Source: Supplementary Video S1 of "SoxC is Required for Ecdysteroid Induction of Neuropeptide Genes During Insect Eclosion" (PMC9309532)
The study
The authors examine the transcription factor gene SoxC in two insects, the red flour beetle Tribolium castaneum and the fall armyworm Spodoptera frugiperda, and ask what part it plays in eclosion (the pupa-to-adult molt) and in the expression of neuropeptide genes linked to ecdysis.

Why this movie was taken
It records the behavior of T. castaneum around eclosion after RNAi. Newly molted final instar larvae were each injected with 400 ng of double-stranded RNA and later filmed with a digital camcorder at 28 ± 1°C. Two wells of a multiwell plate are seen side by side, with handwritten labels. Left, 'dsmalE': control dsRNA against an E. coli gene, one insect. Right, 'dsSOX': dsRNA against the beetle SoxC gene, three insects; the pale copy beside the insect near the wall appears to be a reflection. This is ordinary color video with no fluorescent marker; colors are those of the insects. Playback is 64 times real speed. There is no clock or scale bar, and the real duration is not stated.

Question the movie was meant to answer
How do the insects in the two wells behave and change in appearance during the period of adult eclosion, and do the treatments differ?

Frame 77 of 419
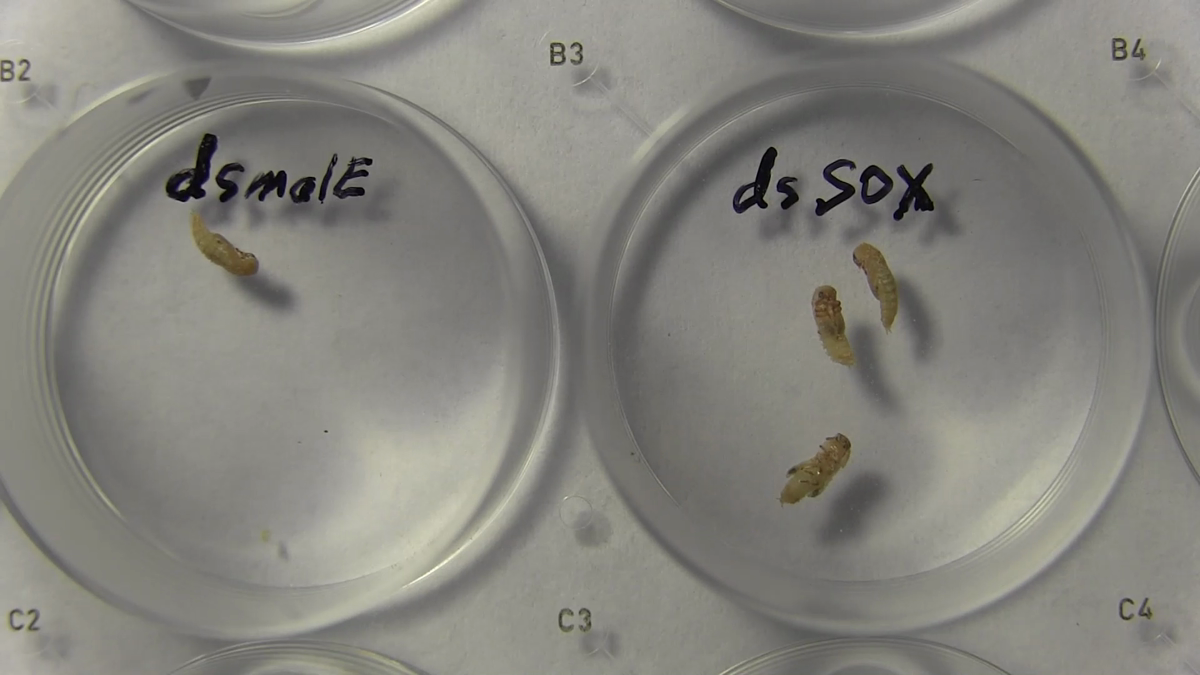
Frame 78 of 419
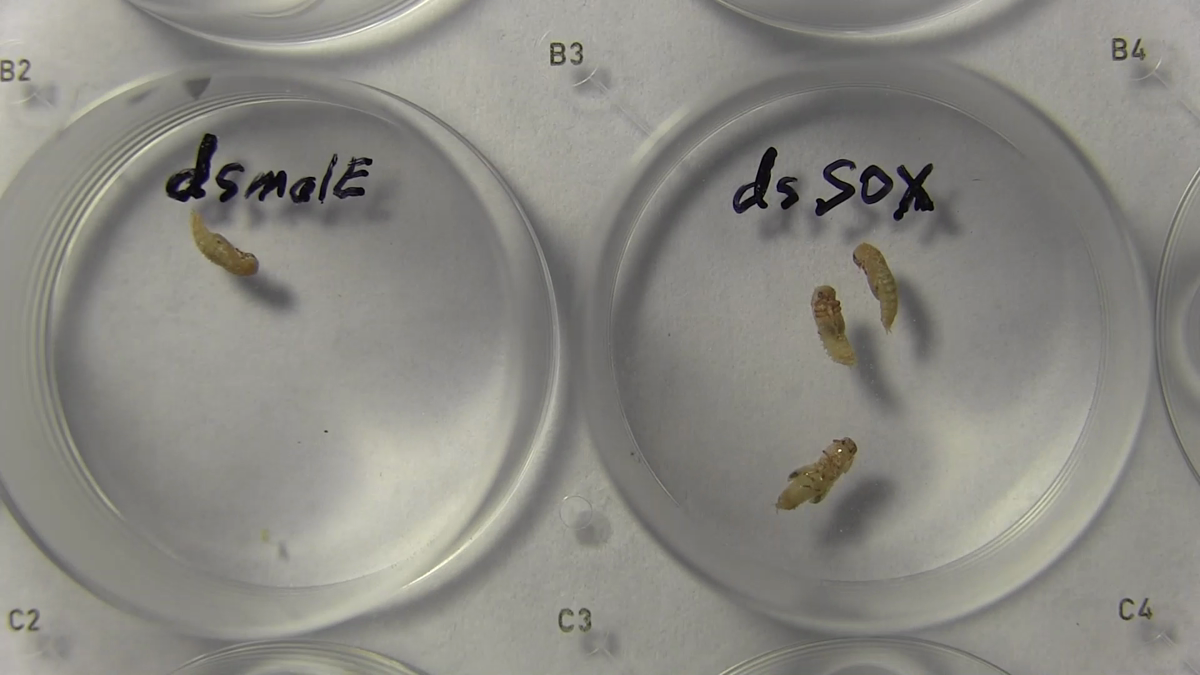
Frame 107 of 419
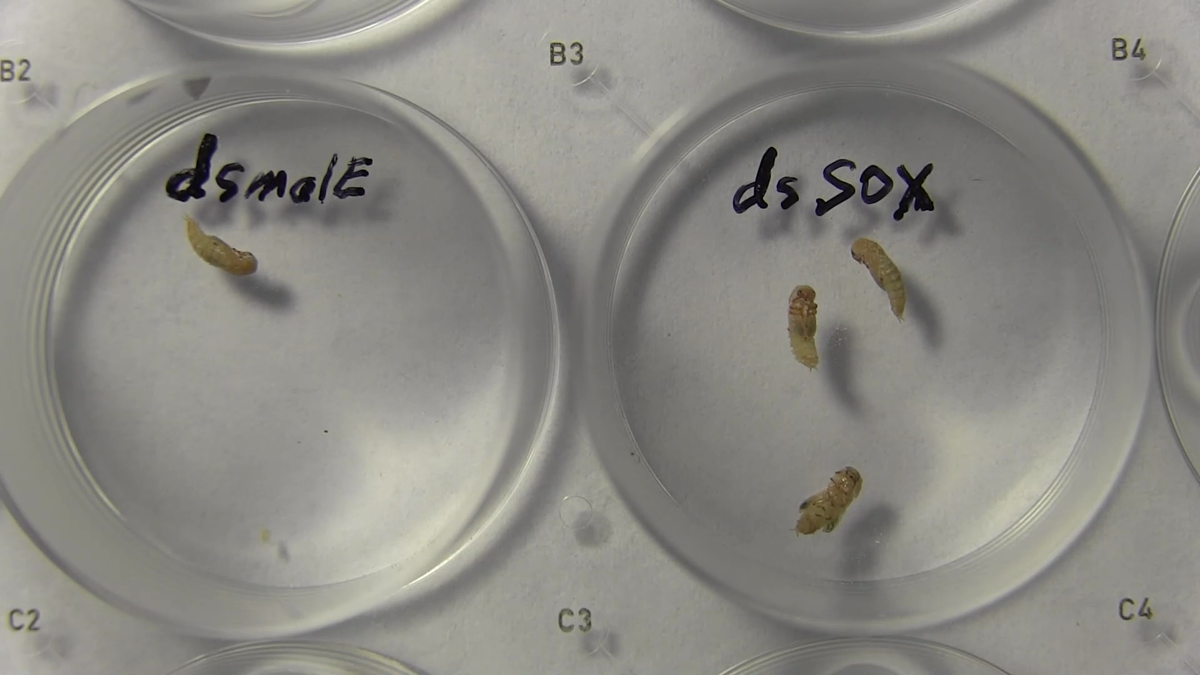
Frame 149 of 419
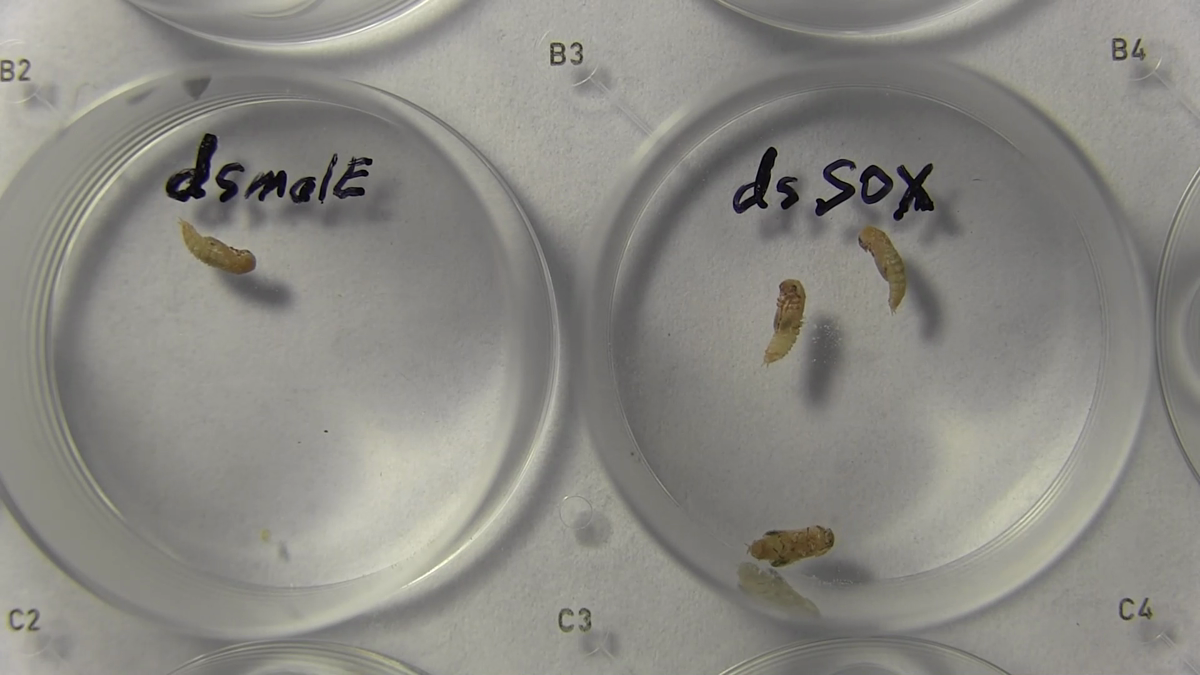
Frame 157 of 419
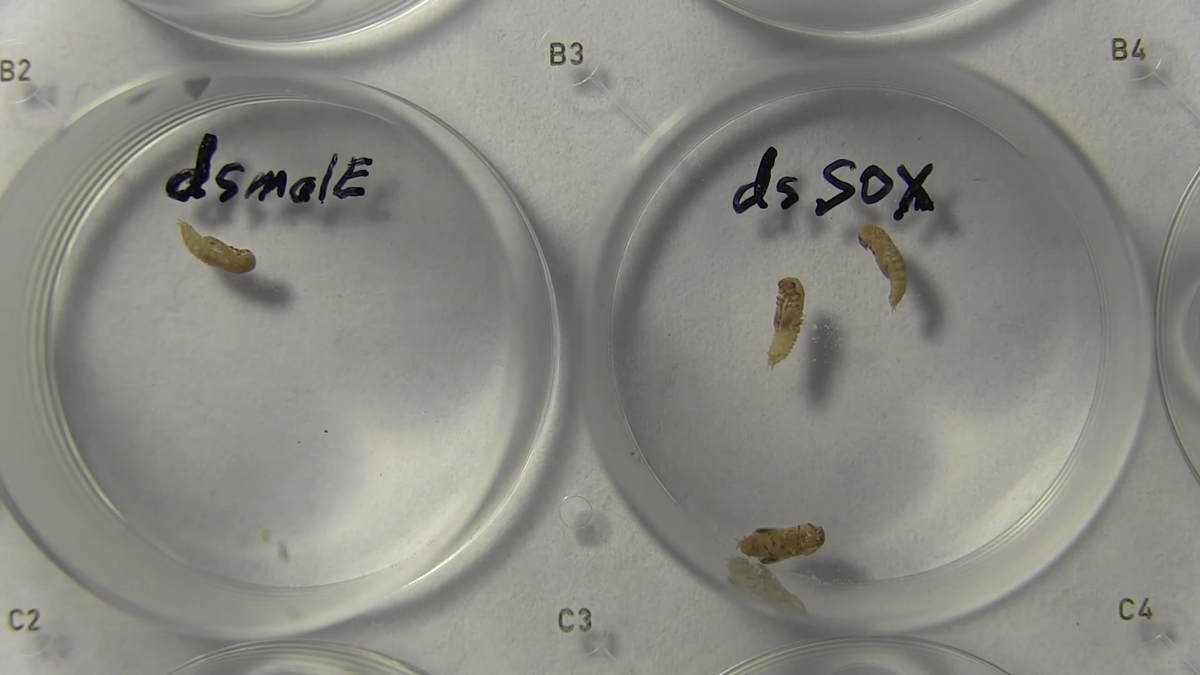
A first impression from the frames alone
Two separable stall points in SoxC-dsRNA ecdysis: before skin slippage, and at the final tail release. The dsSOX insects do not share one block. The first and third lift their wing tips off the sides and loosen their legs somewhat, then stall with legs over the belly and pupal urogomphi still on the tail. The middle insect passes that point: its skin wrinkles, slides back, and head and legs come free in about the same number of frames as in the control. It then keeps a crumpled sleeve at the tail for over 200 frames. This could be graded knockdown of one process, or two steps with different sensitivity, such as a later motor phase and separation of the posterior cuticle. ETH-receptor knockdown in Tribolium is reported to arrest animals before ecdysis starts, so neither stall looks like complete loss of that signal. With one control and three treated animals this remains tentative.

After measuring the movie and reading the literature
SoxC-depleted beetles stick at different molt stages
In one film, 0 of 3 flour beetles with the SoxC gene turned down got out of their pupal skin, 2 sticking early and 1 only at the tail, a mixture that the paper's own photographs already show and that three animals cannot sort into one graded failure or two separate blocks.

The main limit comes first. Deciding between one graded failure and two separate blocks needs many animals, a dose series and transcripts from each one. The film has three treated insects and one control, so it cannot decide. I also tried to measure whether insect 3 is an intermediate, and the measurement failed: it missed a collar plainly visible in the middle insect and scored one where none exists.

What is seen is simple. To leave its pupal skin a beetle splays its wings, empties the tail of the old skin, frees head and legs, and pulls out. The control passes from emptied tail at frame 377 to freedom at 386. None of 3 SoxC-depleted insects finishes. One of 3, the middle insect, empties its tail at 184, frees its legs by 196-200, about half as fast as the control, and then holds a crumpled sleeve on its tail for some 220 frames. Two of 3 splay their wings and never free head or legs, for ~350 frames in insect 1 and only ~110 in insect 3, which may yet have moved on.

The first reader put those two at one point, before slippage. By eye insect 3 has an emptied tail collar, as the control has at 377-378, and insect 1 has not. If so there are three stopping points, which would favour a gradient; this stays an impression.

Editing does not explain the result. The other well barely changes across the jumps at 340 and 386, though short gaps at 78 and 158 are not excluded. All three animals still move at the end, insect 1 weakly. Contact with insect 3 comes ~90 frames after the middle insect is stuck, though lying on its back may help to keep the sleeve on.

Two side results: the middle insect spreads and folds its hindwings with the sleeve on, and all three redden without shedding. No control was followed long enough to compare colour.

The paper states incomplete shedding and animals stuck in the skin, and Fig. 2D pictures both a largely covered animal and animals with a tail sleeve. It gives no order, timing or counts. Loss of a cuticle protein or an LPMO15 enzyme in this species also gives slipped skin and trapped adults, so weak drive and poor skin release cannot be told apart here. EH transcript is not lowered at day 5 or in new adults, which does not help a simple peptide-shortage account. What remains new is the time order in three animals.

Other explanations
1. Two separable steps (first reader). For: 2 of 3 early and 1 of 3 at the tail, with no intermediate that survives measurement. Against: insect 3 looks intermediate by eye; no replicate of the tail stall in the film. About 0.25.
2. Mechanical: the sleeve persists because the animal lies on its back on plastic. For: the control is upright in the first frame it is free (386) while the middle insect stays by the wall; insect 3 touches it at 290-294. Against: the sleeve was already held ~90 frames before contact, and several animals of Fig. 2D have tail skin too. As sole cause of the tail stall about 0.1.
3. Cuticle separation or structure fault, not peptide shortage: TcCP30 and TcLPMO15-1 RNAi give slippage and then entrapment. A film cannot separate this from weak drive; it is compatible with either 1 or the leading reading, so it gets no separate share.
4. Injury, drying or handling. For: one control only, insect 1 loses 8% of area and moves less late. Against: loss is small and the paper reports the defect in other animals. About 0.15.

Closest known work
PMC9309532 (source, opened) is nearest: same experiment and the same range of end states in Fig. 2D. What is left as new is only the time order in 3 filmed animals.
PMC4440208 (opened, passages): TcCP30 RNAi, apolysis and slippage evident, ~70% cannot shed, others eclose with bad elytra; same species and graded outcome, cuticle protein gene.
PMC9156745 (opened, passages): TcLPMO15-1 RNAi, slippage then entrapment; enzyme gene, uniform arrest.
PMC11650714 (opened, passages): TcSlbo controls TcEH and its knockdown prevents shedding; no stall stages in the passages read.
PMC7736071 (opened, passages): cites Arakane et al. 2008 that Tribolium ETHR-A knockdown arrests before ecdysis starts; supports the first reader's contrast second-hand.
PMC9954269 (opened, passages): TcCTL15 RNAi eclosion defects, CCAP receptors lowered; no stall stages in the passages read.
PMC12393706 (opened, passages): Drosophila EH receptor; scores pre-ecdysis and ecdysis phases separately, different species.
Arakane et al. 2008 was not found in the open collection and not read.

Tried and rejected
Tail collar by width profile and by waist and colour: uninformative, since the middle insect at 188 is missed and insect 3 at 130 scores falsely; my earlier claim of three stopping points is reduced to an impression by eye. Reddening as a mark of insect 1 alone: rejected, all 3 redden. Long cuts: rejected at 340 and 386, short gaps not excluded at 78 and 158. Plate drift: none. Collision causing the tail stall: rejected, ~90 frames too late. Dead animals: rejected. Frames to minutes: not converted, interval unknown. Could not be run: transcripts per animal, dose series, sections, more controls.

